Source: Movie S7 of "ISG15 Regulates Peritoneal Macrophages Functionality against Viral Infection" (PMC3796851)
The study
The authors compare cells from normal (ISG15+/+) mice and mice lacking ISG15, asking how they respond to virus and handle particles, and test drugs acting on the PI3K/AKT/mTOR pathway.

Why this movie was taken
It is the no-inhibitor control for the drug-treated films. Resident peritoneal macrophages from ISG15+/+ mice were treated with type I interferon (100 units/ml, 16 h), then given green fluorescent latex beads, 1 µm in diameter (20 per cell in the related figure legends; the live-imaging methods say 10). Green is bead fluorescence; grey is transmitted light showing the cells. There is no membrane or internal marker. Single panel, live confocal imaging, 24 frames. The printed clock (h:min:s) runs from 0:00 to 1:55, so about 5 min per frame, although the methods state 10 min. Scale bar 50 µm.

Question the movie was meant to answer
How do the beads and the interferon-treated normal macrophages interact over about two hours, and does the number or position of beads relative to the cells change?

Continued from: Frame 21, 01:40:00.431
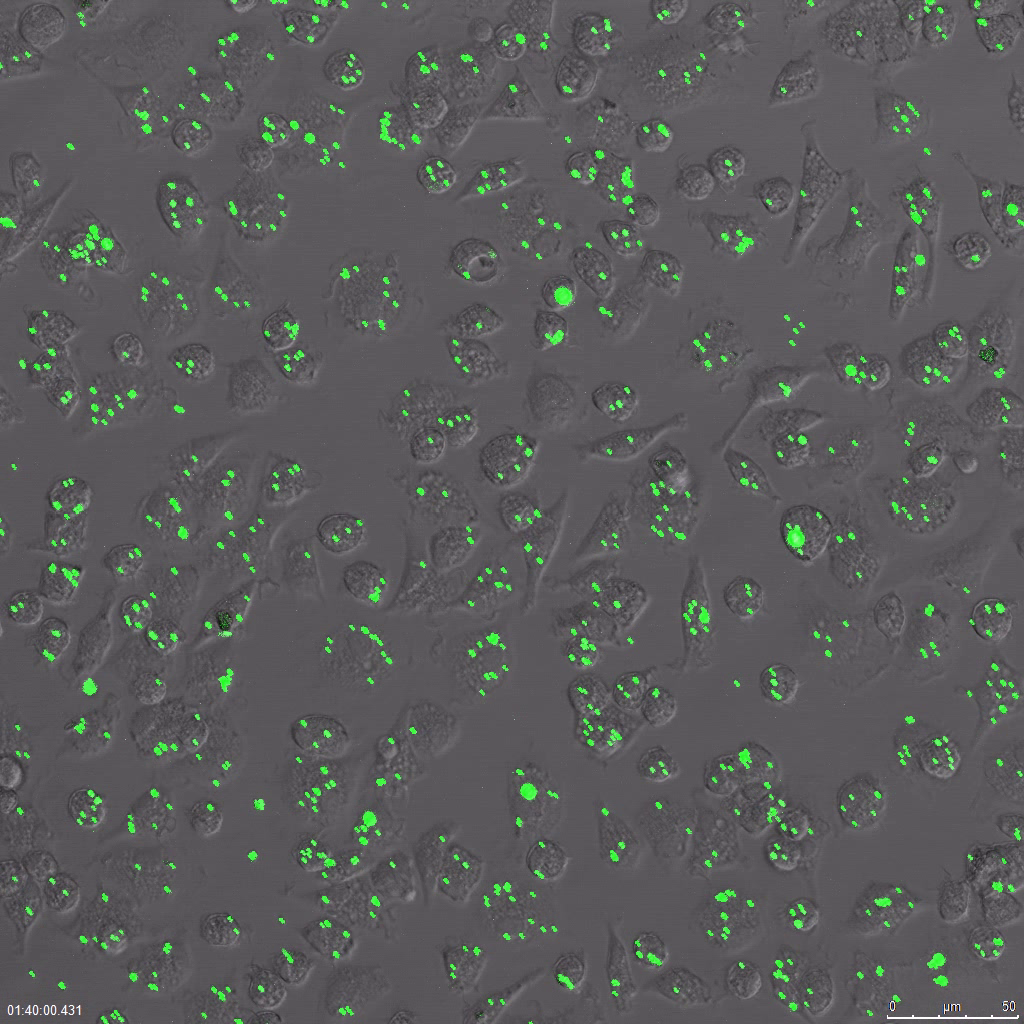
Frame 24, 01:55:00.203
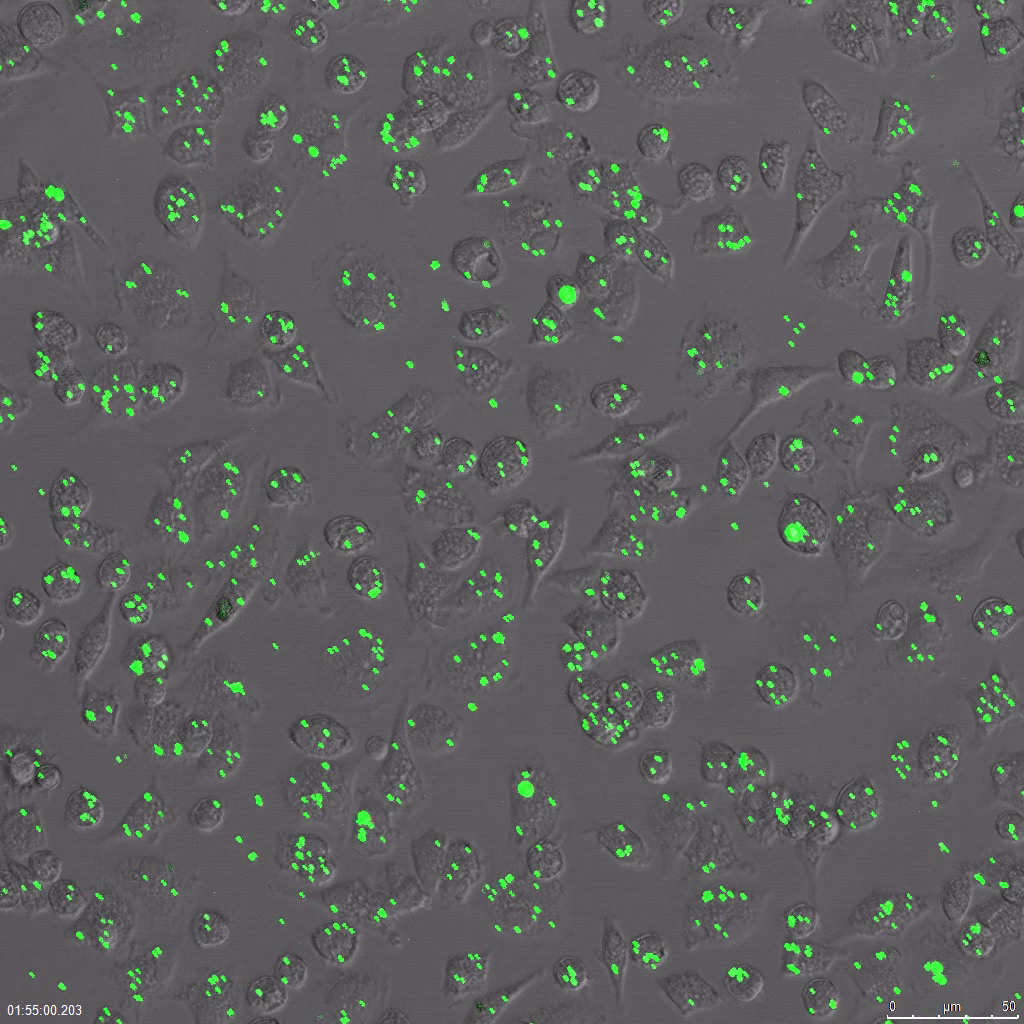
At the end of the film, the macrophages are still migrating, reshaping and picking up beads, so capture has not visibly saturated. A previously bare rounded cell gains one bead and keeps it across the interval, and another acquires a small clump. New particles also appear on open substrate, while some cells remain empty.

A loaded rounded cell crawls about 14 µm to a bead group over a thin cell. In the heavily loaded cell at the field's edge, what looks like the same large clump travels about 27 µm as thin processes form. It separates from the other beads, so surface flow or phagosome traffic probably adds to cell movement.

The large free aggregate is gone, and a similar one lies about 20 µm away against a rounded cell within five minutes; rolling is possible. Over two hours, bead association rises without uniform central gathering. This control shows sustained, motile particle handling, but cannot measure engulfment or isolate the contributions of interferon, ISG15 or PI3K.

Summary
Macrophages clear particles by binding them, extending actin-rich membrane around them and, when engulfment succeeds, carrying the phagosome inward. Here interferon-treated normal cells already carried beads at 0:00, though many had few or none. Beads kept arriving from the medium: fluorescent spots in the field rose from about 160 at 0:00 to 330 at 0:30, 520 at 1:15 and 670 at 1:55, somewhat more slowly late on but without a plateau. From 0:05 cells also spread onto beads, and from about 0:40 loaded cells clearly moved onto clumps, so encounter depended on motility as well as settling. Between 0:45 and 0:55 some marginal beads moved over cell bodies, probably through surface flow, margin retraction or phagosome transport. From 1:05 to 1:30 migrating cells mostly kept their beads, but some groups spread apart, regrouped or were left on other cells. By 1:55 many cells carried several beads, although a few remained bare. Bead handling was therefore sustained and motile, without uniform gathering at the cell centre.

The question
The macrophages contact, hold, carry and rearrange the beads, and more cells carry more beads with time: compare 0:00, 0:30, 1:15 and 1:55. The rising total alone does not show this, because the wortmannin film of the same study gains at least as many spots (about 175 to 820). There the beads stay spread almost at random, whereas here bead pairs 4–6 µm apart are about twice as common as chance, as expected if cells collect and hold them. Position also changes, in both directions: some beads move from edge to body (0:45), while others spread or stay peripheral (1:25, 1:55). The movie therefore answers the question partly. It shows increasing association and firm attachment, but cannot separate bound from engulfed beads, because it has no membrane marker or depth information. Clumps and thin, hard-to-see cells also prevent an exact count. By itself it cannot assign the behaviour to interferon, ISG15 or PI3K.

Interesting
First, uptake differs persistently between neighbours. A large rounded cell at the field's corner looks bare in all 24 frames. In a touching rounded pair, one cell takes its first bead at 0:45 and keeps beads to the end, while its partner stays bare. This could mean another cell type, low receptor levels or chance; focus could hide beads. The difference is clear, its cause unknown; test with lineage and receptor staining plus z-stacks.

Second, a broad, flat cell goes from a few beads to many by 1:55, spread across it and often near its edge. Small phagosomes may centralize poorly, since those near 1 µm move back and forth more than larger ones in cultured macrophages (PMC5719076), or the beads may remain outside. Test with outside-bead antibody, tubulin and LAMP1 labelling.

Third, one lightly loaded cell rounds up around a dark cleft at 0:50, which opens by 1:05 into a round hollow about 9 µm wide and grows to roughly 11–12 µm by 1:50, with a dark body inside and beads only at its rim. It is probably a large vacuole, such as a macropinosome or a phagosome holding unlabelled debris, though a deep surface fold is possible. The growth is clear, its identity uncertain; test with fluid-phase dextran and a membrane dye.

